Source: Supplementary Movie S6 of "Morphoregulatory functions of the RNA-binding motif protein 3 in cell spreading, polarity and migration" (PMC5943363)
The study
The authors raise or lower the RNA-binding protein RBM3 in cultured cells, including the B104 neuroblastoma line, and examine cell shape, spreading and movement.

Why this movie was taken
It belongs to the live-imaging migration experiments. B104 cells were transfected, replated 48 h later onto glass coverslips coated with fibronectin (5 µg/ml), and filmed on a confocal microscope at 35–37 °C and 5% CO2. From the text and movie order this is most likely the overexpression condition, with cells expressing an EYFP-RBM3 fusion; the caption does not say so, and an EGFP-only control is possible. Green is the fluorescent protein in transfected cells. Coloured lines are cell paths from Imaris tracking; colour encodes time. The figure legend for similar tracks gives white as start and red as end, but purple and blue also appear here, so direction is uncertain. The grey spheres are probably the tracking software's position markers (not explained in the paper). Single panel; images were acquired every 5 min, but the interval between these frames is not stated. No clock or scale bar is visible.

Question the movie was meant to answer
How do cells in this condition move, and what shapes do they take while moving?

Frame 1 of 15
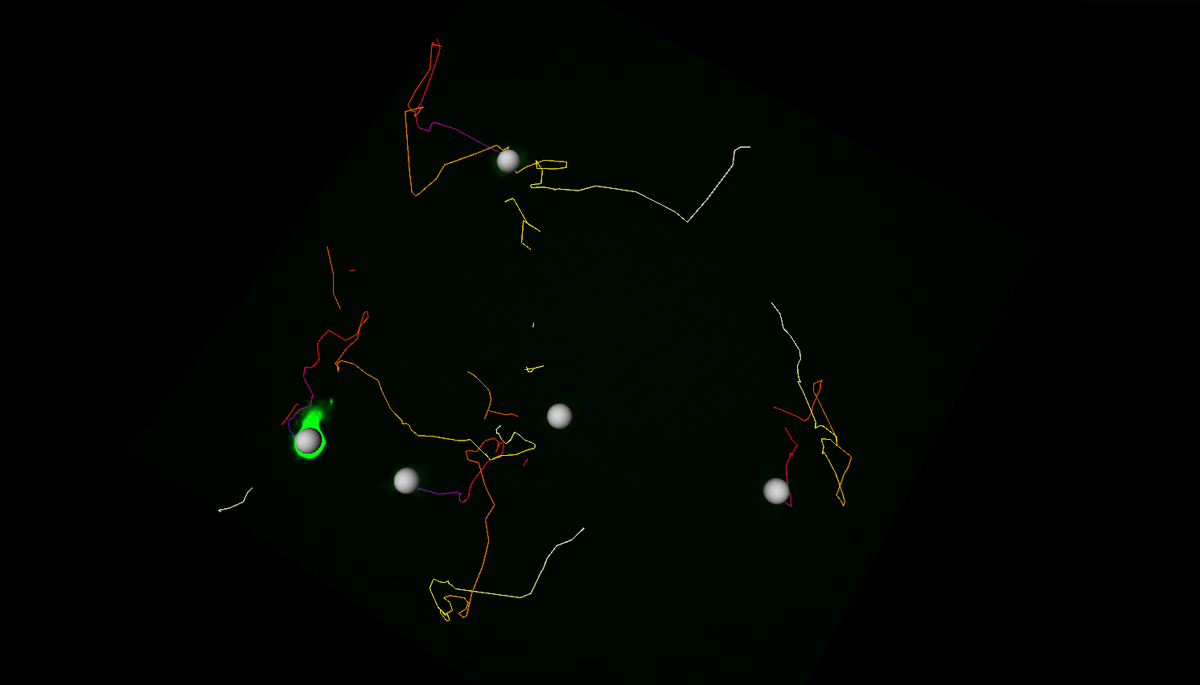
These are B104 neuroblastoma cells lying singly on fibronectin at the start of crawling, and the experiment asks whether RBM3 level changes how they shape themselves and travel. In adherent cells generally, Rac- and Arp2/3-driven actin polymerisation extends the front, integrins grip the fibronectin, and RhoA-myosin II contraction draws up the body and releases the rear. RBM3 is a cold-inducible RNA-binding protein, mainly nuclear but able to shuttle to the cytoplasm (PMC5021741), so extra RBM3 could plausibly alter the supply of adhesion or cytoskeletal proteins. If the label is EYFP alone or EGFP, however, it reports only transfection and cell outline.

One strongly expressing cell is already asymmetric: its rounded body carries a single broad process that fades into a ragged, fan-like end. That process could be a leading lamella or a tail not yet retracted, and only movement will tell. The other four cells are much fainter, probably because transient transfection gives uneven expression. They are compact and barely wider than their markers, with at most short points at their edges. That is how cells look while still attaching after replating.

This frame opens the recording, because the study's marker-free movie of the same cells starts at the same instant. The blue, purple and magenta ends of the paths, where several markers sit, are therefore the starts, and the cells will move towards the white ends, opposite to the legend. The paths combine fairly straight runs with sharp reversals and tight loops, suggesting persistent crawling broken by repolarisation without a shared direction.

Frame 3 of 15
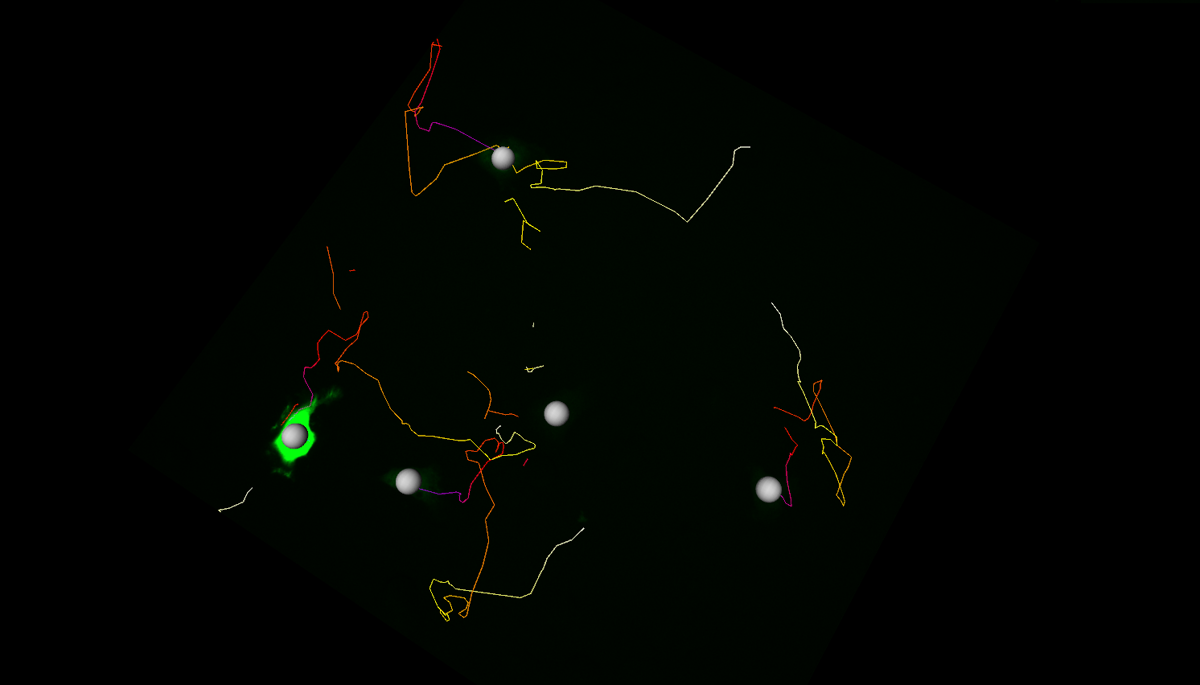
The cells are spreading on the fibronectin more than they are travelling. Every one covers more ground than at the start: roughly 15-40% more for most, and nearly double for the uppermost cell, which has flattened into a polygon with short, faint points. Probably Rac-driven actin assembly is pushing out much of the margin while new integrin attachments hold the gains, before any cell commits to one front.

The brightest cell spreads unevenly. Its smooth, rounded body has become angular, new wispy protrusions have appeared at the pole opposite the original process, and small spikes line one flank. The broad process has lengthened and narrowed to a tapered arm with a thin, faint end. The cell has thus gone from one dominant protrusion to several competing ones, and actomyosin pull between integrin attachments probably draws the outline into corners. RBM3's part in this cannot be read from one cell.

The body has shifted only a short way, sideways from the old process, so whether that arm will lead or trail is still unresolved. This marker and the one on the uppermost cell moved along the blue-purple parts of their paths, as expected if those are the starts. Two of the other three cells barely moved, so the cells are not setting off at one shared pace.

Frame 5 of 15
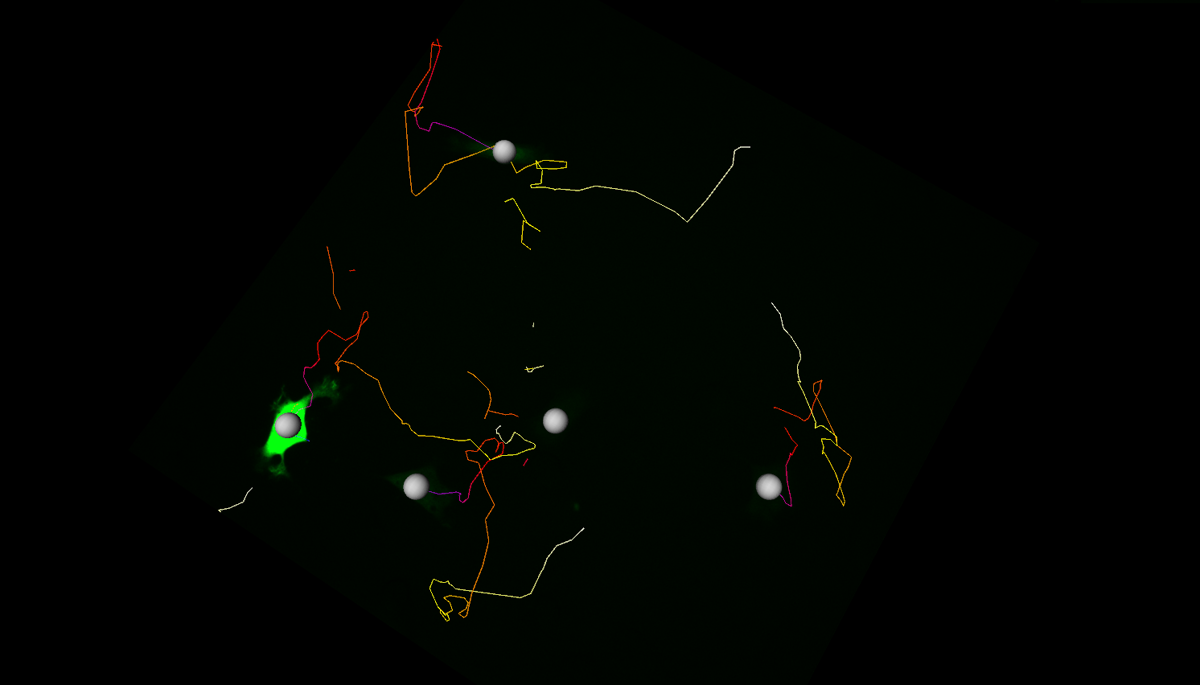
The brightest cell is still in a tug-of-war between fronts, but its protrusions are becoming broader and more stable. The old arm was not withdrawn: it now ends in a wider, ragged fan, which weakens the idea that it was a retracting tail. At the opposite pole the wisps have thickened into a stubby lobe around a dark gap, probably bare substrate, while fine protrusions persist on a third corner. The body's flank is concave between these extensions, as expected if myosin II tension pulls the edge inward between integrin anchorages. The body has moved a little sideways, not yet committed to either pole, and a blue piece of path is now exposed behind it, consistent with blue as the start.

The uppermost cell has stopped spreading all round and drawn itself into a spindle: it is about one and a half times as long as it was as a polygon, with a faint extension at each end, yet its body has barely moved. It therefore takes on a long axis before it travels. The dim cell nearest the brightest one has started along its purple path as a wedge, its narrow point behind and a broad, ragged edge ahead, so it is probably already front–rear polarised. Small round label-free spots lie near that edge. The central cell is also beginning to lengthen.

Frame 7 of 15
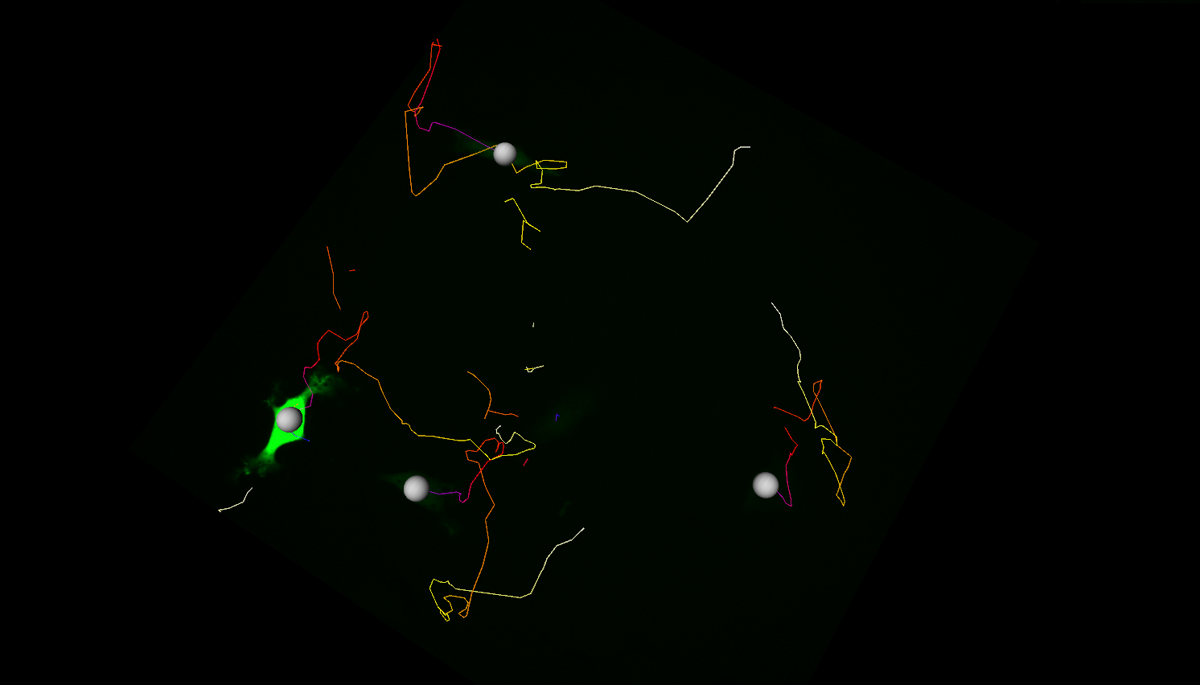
The brightest cell has resolved its competing protrusions into two main opposed fronts and is now stretched between them. Its stubby lobe has grown into a tapered process ending in a ragged fan, while the older arm keeps its own fan and the body has narrowed towards a spindle. Probably both ends hold Rac-driven actin growth and integrin attachments, so myosin II pull is nearly balanced and the cell elongates rather than travels. The body has edged only slightly toward the older arm, too little to name a leader.

The dim neighbour has stalled, but it keeps its narrow point behind. Its broad front has split in two: one ragged lobe lies ahead and a thin branch with a small foot reaches off to the side. Two parts of one front now pull in different directions against a tail that still holds, which probably explains the pause. The uppermost cell stays a spindle with little net movement; its trailing end has tapered to a point while its forward end remains broader, so its two ends are starting to differ.

The central cell loses its marker but remains faintly visible as a lengthening spindle beside a short blue path, so its tracking ended, not the cell.

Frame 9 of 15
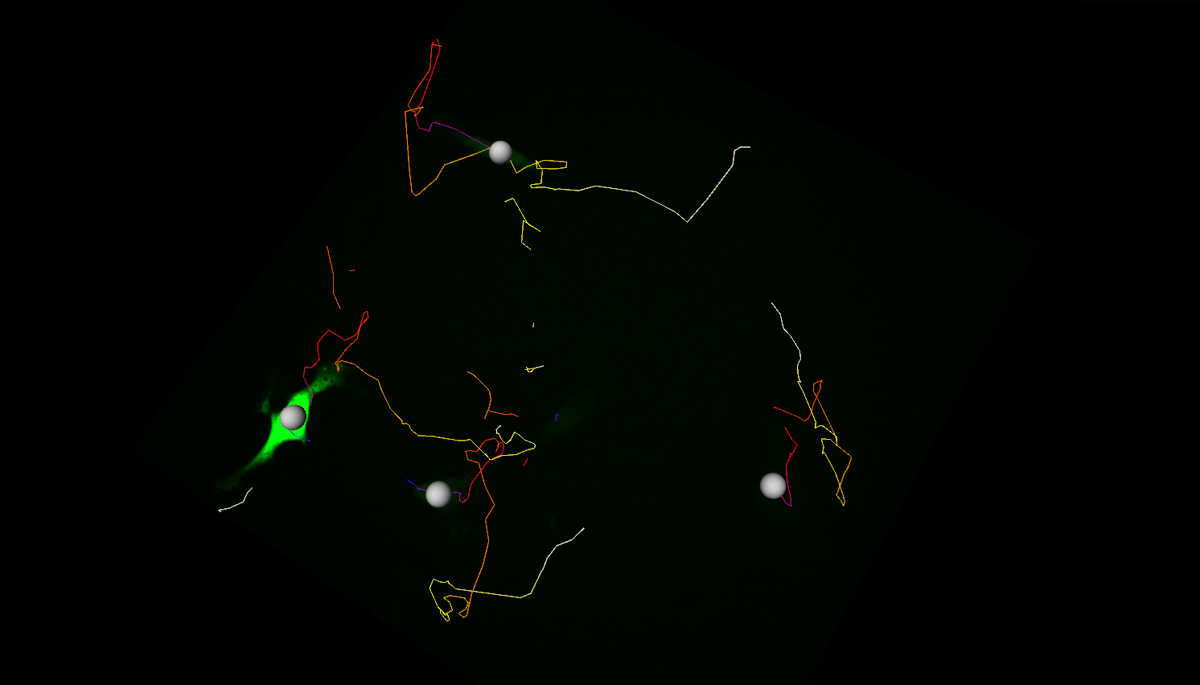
The dim neighbour has broken out of its stretched state and is now travelling. It barely moved at first, then jumped along its purple path, drawing in its narrow rear point while faint signal spread ahead of it. That slow-then-fast advance fits a rear whose integrin attachments gave way to myosin II pull, and it shows that the narrow point was a tail. The side branch stays out where it was, now off the cell's flank.

The brightest cell remains stretched, but its two ends now differ. The older arm's ragged fan has filled into a thicker, coherent lamella with round dark spots, probably vacuoles or macropinosomes that exclude the label. Similar spots lie in the dim neighbour, so they are not peculiar to the strongest expressor. The opposite process has lost its spikes and become a long, smooth taper, though its tip still reached outward, so it is not yet a retracting tail. The body again edges only slightly toward the older arm.

The uppermost cell, still a spindle, has become slimmer and creeps along its purple path. The far cell has polarised: one side has narrowed to a faint, thin tail while a broad, thin sheet spreads on the other. It inches forward after its earlier drift the opposite way, so it has reversed.

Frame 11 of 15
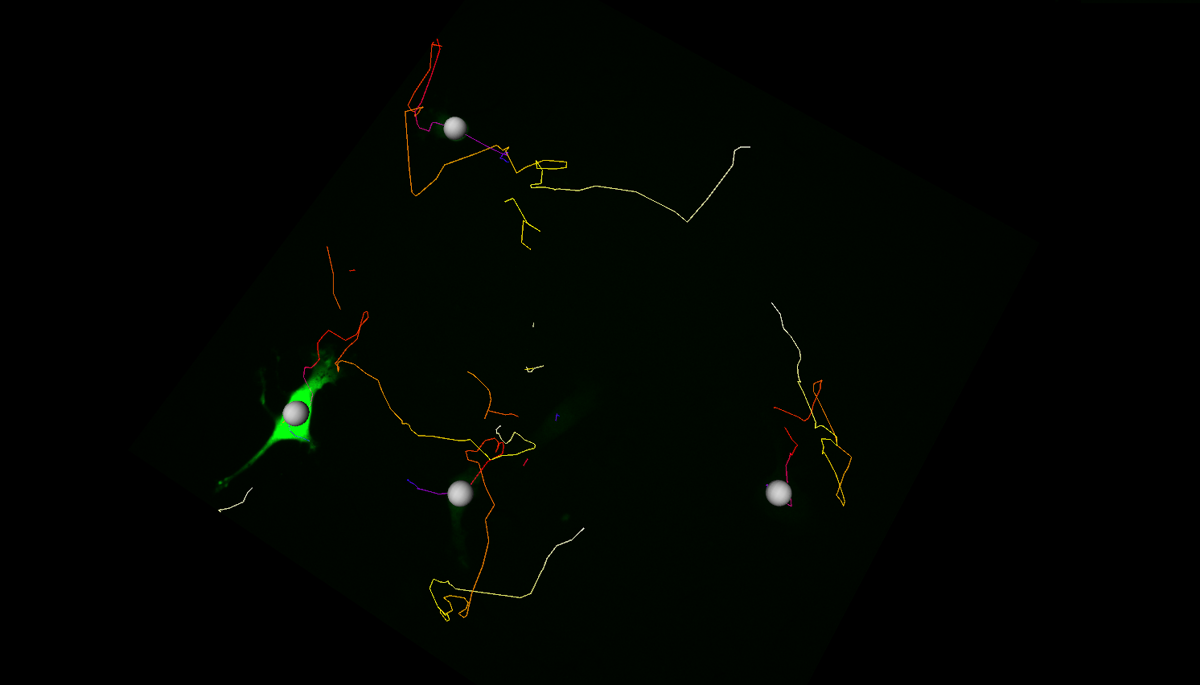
The uppermost cell has torn free at the rear and surged. Its forward end first opened into a small fan while its rear thinned to a long, beaded strand; then the strand was gone, the cell had shortened to about half its length, and the body had jumped well along its purple path in the largest step of any cell so far. A speck of label stays behind at the old tail tip, probably membrane left on an attachment that held when the strand broke or pulled off. This repeats the dim neighbour's stretch-then-release pattern, here with the detachment itself visible. In other cells, too, loosening of rear adhesions is a prerequisite for rear retraction and forward translocation (PMC7463699).

The brightest cell is settling into one front and one rear. The process opposite the older arm has thinned from its base into a narrow stalk, and its terminal fan has collapsed into small beads while the tip stays in place. Probably myosin II is drawing cytoplasm back into the body while integrins still hold the tip, so this now looks like an anchored tail. The older arm keeps its broad, vacuolated, ragged lamella, and the body creeps toward it. The flank protrusion has become thin, branching strands.

The neighbour advanced, then stalled. Its side branch has lengthened into a process across the old line of travel, with weak signal on the opposite side, so it is probably repolarising for a turn.

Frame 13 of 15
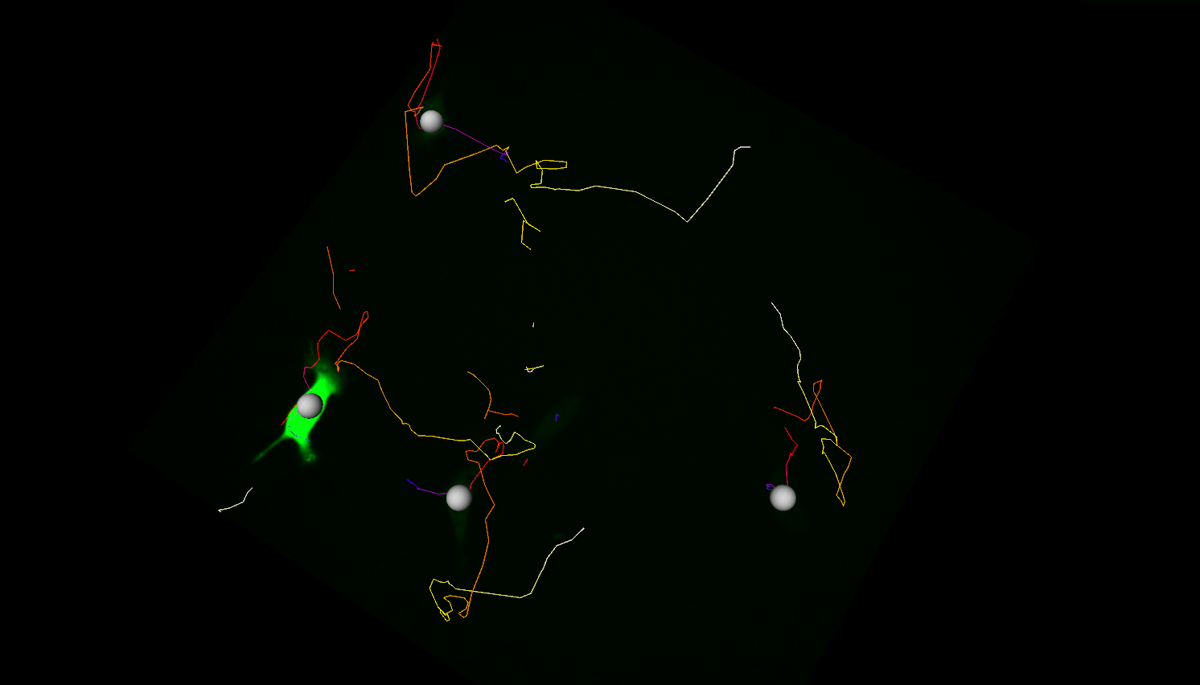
The brightest cell has released its tail and now moves as a polarised unit. The anchored tip had held while its stalk thinned; it first slipped slightly, losing its beads, then pulled well back toward the body, leaving a tail about half its former length. Probably myosin II tension finally overcame the integrin attachments there. With the rear freed, the body advanced along the purple-magenta path into the older arm, whose front edge gained little ground: thick cytoplasm filled the neck, and the vacuole-like spots are no longer resolved beneath the bright label. The older arm is therefore the leading side, not the tail considered at first. Polarity is still incomplete, because the branching flank strand withdrew while a stubby, ragged lobe grew at a rear corner.

The uppermost cell moved quickly, then slowed where its path bends. After contracting it has re-spread, and its faint signal now lies across the old direction, consistent with repolarising. The neighbour remains stalled but keeps elongating: its long process has reached further out, smooth and tapering, and a fainter extension has grown from the opposite end. It is thus becoming a spindle held at both ends, with neither yet identifiable as front or tail. The far cell creeps, its broad sheet ahead and thin tail behind.

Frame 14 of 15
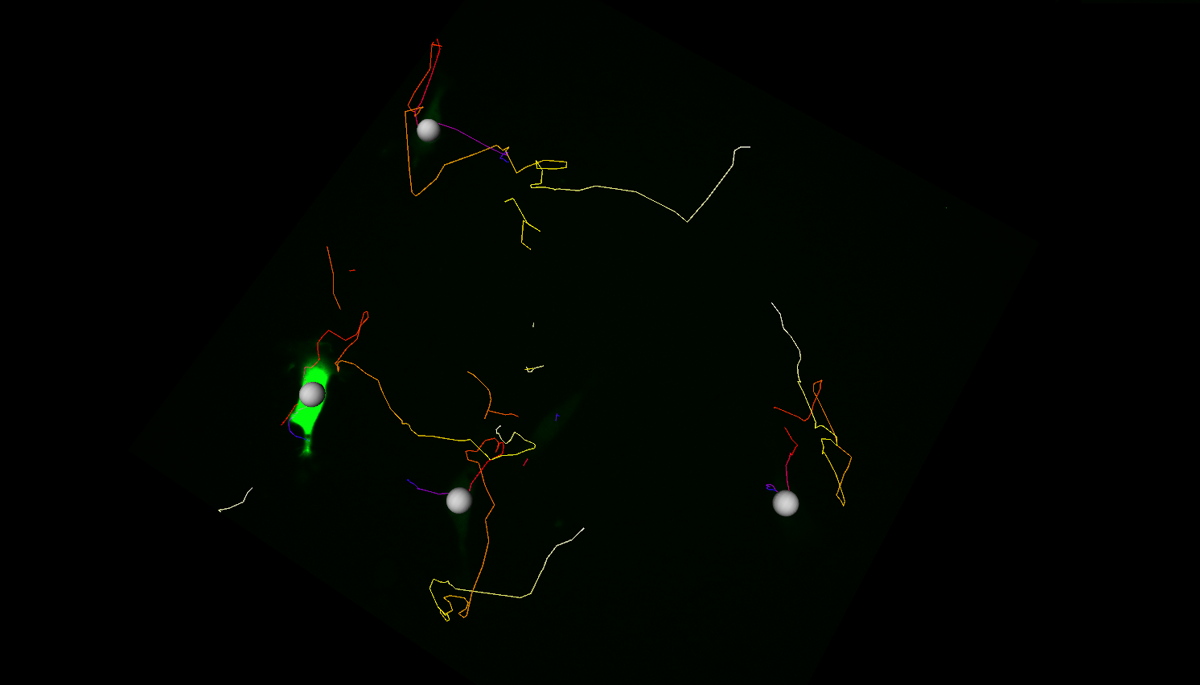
The brightest cell is advancing as a more unified front–rear machine. The remnant of its released tail has been fully drawn in, leaving only a pointed rear corner. The stubby lobe beside it did not become a rival front: its tip stayed almost in place while the body moved off, stretching it into a short stalk with a small, ragged foot. It is now acting as a second tail, probably still held by integrin attachments while myosin II pulls the rear edge concave around it.

At the leading side, thick cytoplasm has swung sideways, filling the former notch in the flank, and faint, ragged lamella now fans out widely on both sides of it. The body's long axis has swung and its step points off the old arm's line, along the bend in its path. Rac-driven protrusion on the side of the former notch is probably steering this turn.

The uppermost cell has stretched out across its old direction and its body has begun to shift along this new axis, supporting repolarisation. The neighbour stays nearly in place as a long spindle, still extending at both ends, probably the same balanced pull that held the brightest cell earlier. The far cell creeps on with its sheet ahead.

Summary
B104 cells on fibronectin first spread, then crawl singly by cycles of stretching, releasing and turning. From other work, Rac-driven actin growth extends fronts, integrins grip, and myosin II pulls the body forward and frees the rear; none of these molecules is labelled here. All five cells began compact and enlarged their footprints over the first frames (1–6). The brightest cell grew competing protrusions (frames 3–5) and stretched between two ends (frames 7–9). One end thinned into an anchored tail (frame 11), which halved in length by frame 13 while the body advanced. By frame 14 the cell was compact, with a second small tail. The dim neighbour surged from frame 8 to 10, then stalled and became a long spindle. The uppermost cell was a spindle by frame 5, tore its rear free between frames 10 and 11, surged to frame 12, then slowed. The far cell drifted, reversed and crept on behind a broad sheet; the central cell, untracked after frame 5, lengthened into a nearly stationary spindle. The last frame is blank. The same cells appear without markers in a 79-frame movie of the study that matches this one frame for frame. If each frame is one 5-min acquisition, the 14 usable frames span about 65 min and the full paths about 6.5 h. Speeds in micrometres cannot be given without a scale bar.

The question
The movie answers this partly. In this condition the cells move singly and intermittently, without a shared direction: they creep, surge and pause, and some repolarise. Shapes pass from compact to multipolar or polygonal, to bipolar spindle, to tailed, to compact again; the brightest and uppermost cells show most of this series, and the others parts of it. Blue is the start and white the end of each path, because white ends meet cells in the last frame of the marker-free movie. In another recording from the study, whose condition is not stated, most cells were still round or only modestly elongated by frame 14, whereas all five here were elongated at least twofold. The label is dimmer over the nucleus in several cells there but not in the faint cells here, so the two may carry different constructs. RBM3 is mainly nuclear in other work (PMC5021741), but cell thickness could also explain the contrast. Without a confirmed construct and control, the movie cannot show that RBM3 causes this behaviour.

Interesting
First, rear release may set the pace. Three cells surged as their rear gave way: the neighbour (frames 8–9), the uppermost cell (10–11, leaving a speck of label at its old tail tip) and the brightest (11–13). Among the four tracked cells, the typical step was about three times longer when a cell clearly shortened than otherwise, though the overall link between shortening and step size was weak. Confidence is moderate. Image paxillin and myosin II light chain, vary the fibronectin dose, and inhibit ROCK.

Second, cells may elongate across their old direction before turning. The neighbour (frames 10–14) and uppermost cell (frames 12–14) did so after surging. In the neighbour the new axis grew from a side branch already present by frame 7, before the surge, so an old side protrusion may set the next direction. Confidence is low to moderate because neither turn was completed. A Rac activity sensor with longer tracking would test it.

Third, round label-free spots lay in the brightest cell's leading lamella (clear in frames 7–12) and were hidden or gone when thick cytoplasm entered it. The dim neighbour has similar spots, which argues against a response confined to very high expression. They may be macropinosomes taking up fluid or membrane, or other vacuoles. Confidence is low. Add fluorescent dextran, and compare cells expressing fluorescent protein alone at matched brightness.

